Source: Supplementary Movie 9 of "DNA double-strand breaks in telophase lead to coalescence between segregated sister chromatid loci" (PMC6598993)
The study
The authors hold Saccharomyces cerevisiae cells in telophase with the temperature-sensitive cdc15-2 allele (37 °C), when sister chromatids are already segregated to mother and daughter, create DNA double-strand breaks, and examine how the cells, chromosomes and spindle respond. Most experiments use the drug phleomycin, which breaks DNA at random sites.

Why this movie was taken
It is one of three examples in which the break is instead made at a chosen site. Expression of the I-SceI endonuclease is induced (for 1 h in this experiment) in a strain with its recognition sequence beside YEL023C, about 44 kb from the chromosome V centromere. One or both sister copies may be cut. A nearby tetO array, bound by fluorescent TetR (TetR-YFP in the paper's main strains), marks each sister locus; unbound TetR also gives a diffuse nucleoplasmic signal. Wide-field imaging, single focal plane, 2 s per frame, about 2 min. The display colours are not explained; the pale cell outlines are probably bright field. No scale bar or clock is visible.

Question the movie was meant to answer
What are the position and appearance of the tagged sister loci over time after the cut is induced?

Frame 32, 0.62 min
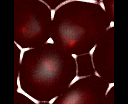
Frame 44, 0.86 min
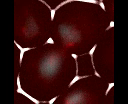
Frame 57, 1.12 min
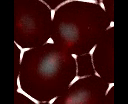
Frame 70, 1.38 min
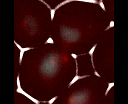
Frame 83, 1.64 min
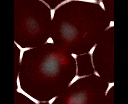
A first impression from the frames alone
A tagged locus crosses the probable neck as a line with a weak focus at each end, then recompacts on the far side. Seen: at 1.08 min one TetR focus lies beside the upper right nucleus. By 1.12-1.14 min it dims and faint signal reaches across the passage. At 1.20-1.24 min weak foci on both sides are joined by a line. At 1.30 min only the far focus remains and it is brighter. The lower left cell's own weak focus stays visible over its pale region, so the arriving focus is not simply that copy. Inference: the leading end arrives before the trailing end leaves, and signal seems to shift from one to the other, as if an extended array were reeled through. If the cells are mother and daughter, both chromosome V copies end in one body. The background asks about position and appearance but does not describe this extended intermediate. Alternatives are fast motion within an exposure, or one end out of focus.

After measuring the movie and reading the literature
Tagged locus appears stretched while crossing yeast neck
In one filmed yeast cell, a tagged piece of chromosome moving between the two cell bodies after a DNA cut is seen for two images as two dots and then as one dot on the far side, which the authors already point out for this movie.

The test that would settle this, a z-stack with a nuclear-envelope or neck marker and uncompressed frames, cannot be run here, and two checks went against the first reader. The passage between the two foci is no brighter at frame 61 than before the crossing. The lower-left cell's own focus has no measurable red excess at frames 61-64. So neither 'joined by a line' nor 'both copies end in one body' is shown.

What is seen is one crossing in one cell, within about 26 distinct images. A TetR focus sits beside the upper-right nucleus. In two successive images there are two peaks about 14 pixels apart, holding their places while the near one fades (64, 49, 40) and the far one grows (28, 32, 43). In the next image the near focus is nearly gone, the passage is at its brightest and the far focus reaches 67. The summed signal stays about constant, except for a 20 per cent dip at the two-foci image. Compression shifts values within held images, so exact ratios should not be trusted.

The likeliest cause is one array drawn out as it passes a narrow opening, at about 65 per cent. The main rival is two objects changing place or focus together. Soluble TetR in a nuclear bridge probably supplies much of the faint line, because it is there beforehand. Threading end first, decondensation and dependence on the cut are untested.

Of two other I-SceI movies, Movie 8 repeats a lengthening focus, from about 6-7 to 11-13.5 pixels after grey subtraction. Movie 10 shows a long line, but it lies on a bridge present from the start and its two bright ends may be the two sisters. In two phleomycin telomere movies, foci stay compact except when two meet; these use another locus, label and damage, so they are contrasts, not controls. No uncut cell of this strain was filmed.

The finding belongs to the source paper. Its description of this movie says the locus is seen as 'an elongated linear signal (or briefly as two foci)', its Results interpret the stretch as local decondensation, and Supplementary Fig. 8c shows the Movie 8 cell. Stretching and recoil of yeast chromosome arms in ordinary anaphase was known before. What remains is a small measurement, with caveats, of an event the authors had already described.

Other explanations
Two objects: the lower-left copy moves to the far site, or another copy comes into focus, while the near copy leaves focus (about 17 per cent). For: the lower-left red excess is about zero at 61-64, just as the far focus brightens. Against: gain and loss coincide in size and time, and the lower-left excess is 12 again at frame 73.

Soluble TetR in a nucleoplasmic bridge (about 60 per cent as the source of much of the joining line; about 5 per cent as the whole event). For: passage signal precedes the crossing and is unchanged at 61; in Movie 10 a bridge is there from the start. Against: it does not explain the transfer of focus intensity.

Fast motion or hopping within an exposure (about 7 per cent). For: exposure time was not found. Against: the same two positions in 2 successive images.

Compression or blending (about 6 per cent as the whole; likely to distort ratios). For: a blend of frames 52 and 64 fits 94 per cent of the passage pattern at 61, and values drift in held images. The fine-noise blend test could not decide (R2 0.74-0.84 at all times). Against: partial far signal is present in two different source images, and Movie 8 shows a comparable elongation.

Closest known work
Nearest is the source itself, PMC6598993 (opened): same movie, same event, including the two-foci form. Left as new: only the intensity accounting and its caveats.

PMC2938479 (opened, passages): chromosome-arm stretching and condensin-dependent recoil in yeast anaphase. Same: transient stretch and recoil. Differs: forward segregation, distances between tagged loci, no induced cut.

PMC12604858 (opened, passages): late-mitosis breaks and cohesin, citing the source for regression; no stretched array found in those passages.

PMC11253511 (opened, passages): Msc1 in late-mitosis repair; no stretched locus found in those passages.

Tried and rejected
Component shape in Movie 9 shows no elongation (major axis 5.5-6.5 px at 56-64), because the signal splits into two peaks. Length alone is not diagnostic: it also reaches 9.5-11.4 px in Movie 1 and 10-13 px in Movie 3 when two foci meet.

Raw-red elongation in Movie 8 failed because cell outlines dominated it. The fine-noise blend test was not discriminating. The decoded spacing could not be reconciled with a 2 min movie at 2 s, nor with the Supplementary Fig. 8 times. No absolute length is claimed, since Movie 9 has no scale. My earlier count of 3 of 3 repeats was withdrawn after the Movie 10 profiles. Searches for stretched operator arrays found no closer paper.

